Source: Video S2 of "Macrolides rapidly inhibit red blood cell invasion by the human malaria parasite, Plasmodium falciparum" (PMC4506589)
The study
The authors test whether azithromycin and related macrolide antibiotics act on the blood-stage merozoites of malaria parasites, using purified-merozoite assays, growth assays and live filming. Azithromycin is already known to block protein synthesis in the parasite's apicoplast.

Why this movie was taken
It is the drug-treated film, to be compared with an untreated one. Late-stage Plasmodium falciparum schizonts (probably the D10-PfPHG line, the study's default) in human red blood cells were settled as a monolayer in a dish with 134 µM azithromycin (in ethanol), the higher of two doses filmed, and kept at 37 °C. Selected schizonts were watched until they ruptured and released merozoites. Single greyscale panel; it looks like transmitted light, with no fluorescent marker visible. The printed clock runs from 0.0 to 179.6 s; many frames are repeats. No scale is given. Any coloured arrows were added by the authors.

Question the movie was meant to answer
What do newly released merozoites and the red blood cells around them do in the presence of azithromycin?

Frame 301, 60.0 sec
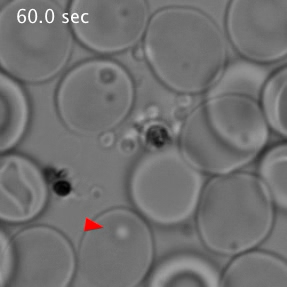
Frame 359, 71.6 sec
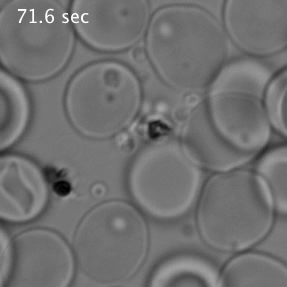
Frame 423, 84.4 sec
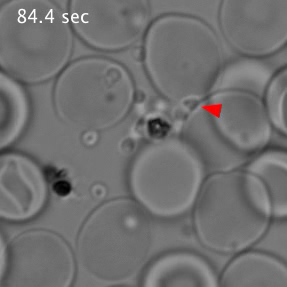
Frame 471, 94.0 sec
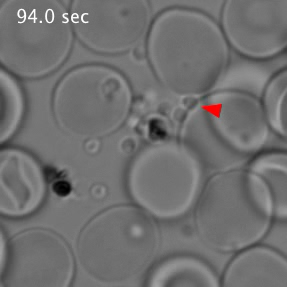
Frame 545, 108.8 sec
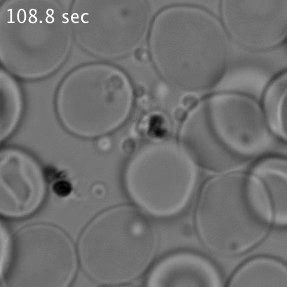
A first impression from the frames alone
Fast lunge and local notch, then slow withdrawal, with no later host response. Between the frames around 82.0 and 84.4 s the upper red cell moves abruptly onto the merozoite. The notes measured a 1.7 µm jerk and a notch at 84.0 s. The cell then draws back over ten seconds or more while the parasite stays at the other cell's rim. The fast capture and slow release differ from the cell's usual jitter. One reading is a brief adhesive or wrapping interaction that failed. However, the upper cell's outline also goes from soft at 82.0 s to sharper at 84.4 s, so it may have dropped in height and squeezed the parasite between two cells. If it was parasite-driven, a drug-exposed merozoite can still trigger deformation but not the steps that normally follow.

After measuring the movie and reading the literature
Red cell lunges onto drugged parasite, then recoils
Once, in the one drug-treated film available, a red blood cell jerked about a sixth of its own width onto a malaria parasite in under half a second, dented at that spot and sprang most of the way back within seconds, but the film cannot show whether the parasite pulled the cell or the cell simply fell against it.

What cannot be settled comes first. Whether the parasite pulled this red cell, or the cell fell or slipped onto the parasite, needs depth information and faster frames that do not exist for this film. It is one event in one treated movie.

The movement itself is real. Until 83.2 s a pale, out-of-focus merozoite hovers just under the upper cell. At 83.6 s a small bright cap lies over it at the rim. At 84.0 s the cell lurches toward it and a scalloped notch surrounds the contact; at 84.4 s the parasite is in focus against the lower cell's rim. The step is about 14-16 pixels, a sixth of the cell's width, under five tracing settings, while 53 usable earlier steps never exceeded 3 pixels. Debris and neighbours do not jump. The claimed slow withdrawal is mostly fast: the rim relaxes with a time constant near 1.5 s, and about two thirds of the displacement is gone within some three seconds, leaving a small residue. No entry or crenation followed by the film's end.

The cause divides the evidence. The cap precedes the main lunge by one frame, which favours adhesion and local deformation by the parasite. Yet the cell's own step in that frame is already at the top of its usual range, its upper rim then doubles in contrast while another cell's rim does not, and traced area may rise by 2 to 12%. A tilt or drop clearly contributed. Two smaller jerks of another cell accompany movements of the residual body. I put parasite-centred deformation at about 50% and passive contact at about 40%.

The drug question is untested. The untreated film shows no such lunge in the overlays, but the automatic test used there also missed the known event. Of four red-arrowed contacts in the treated film, I saw a clear notch in one.

Little is new in kind. The paper counts three deformations without entry among sixteen contacts at this dose. A later paper says azithromycin-exposed merozoites briefly deform red cells and detach, and the method paper describes sub-second to several-second deformation. What remains is one timed recoil, a parasite ending at a second cell's rim, and a red arrow, which the legend reserves for contacts without deformation, appearing 0.4 s after a plain notch; it may refer only to the lower cell.

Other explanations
1. The upper cell slipped off a neighbour, tilted or dropped, and was dented passively by the parasite (about 40%). For: rim contrast doubles and parasite focus changes; nearly the whole cell translates; area may have risen 2-12%. Against: the cap is visible one frame earlier and most displacement reverses within about 3 s. Not excluded.
2. Mechanical tugging by sticky egress debris (about 8%). For: the centre cell makes 2 steps over 5 px in 443 usable steps, at 15.2 s (8.7 px) and 132.4 s (5.6 px), as the residual body moves. These partly meet the first reader's own refuting condition, although merozoites are also near that body. Against: at 84.0 s the residual body barely moves and the notch is at the merozoite.
3. Dish shift, splice or whole-field focus jump (under 2%). Against: debris and other cells do not jump and the centre cell's rim contrast holds. A 2.5-3.4 px shift of several cells comes later, at 85.2 s.

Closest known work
Nearest, PMC7526119 (opened): restates that with azithromycin merozoites 'contact and briefly deform the RBC membrane, and then detach'. Same behaviour as a class; differs in giving no event trace in the passage read.
PMC4344246 (opened; the filming method cited): deformation lasts from a fraction of a second to several seconds, may come in waves, is scored 0-3; most non-invaders deform weakly or not at all. Same: brief merozoite-centred deformation. Differs: no azithromycin in the passages read and no recoil time.
PMC11449297 (opened): red cell-merozoite-red cell chains made with optical tweezers, detaching from one cell when pulled. Differs: external force, no azithromycin in the passages read.
PMC4184798 and PMC7269671 (abstracts only): models of adhesive wrapping and bond-driven deformation.
Left as new: one timed recoil and one parasite ending at a second cell's rim.

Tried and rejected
Dark spot apparently inside the upper cell: fixed in the image, not a cell marker. Whole-patch sharpness: contaminated by the red arrow. Darkest-pixel rim tracking over the whole film: unstable, used only after 84 s. Late outlines (frames 493, 517, 525, 557) visibly jump. Mean difference in the merozoite window did not separate before from after (4.25 against 4.04). Automatic merozoite tracking jumped between objects. Automatic outline tracing with an area filter missed the known event, so its control negative carries little weight. My earlier claim that area was unchanged was withdrawn. Lower-cell rim shift at 85.2 s may be a detector switch. First registration script failed.

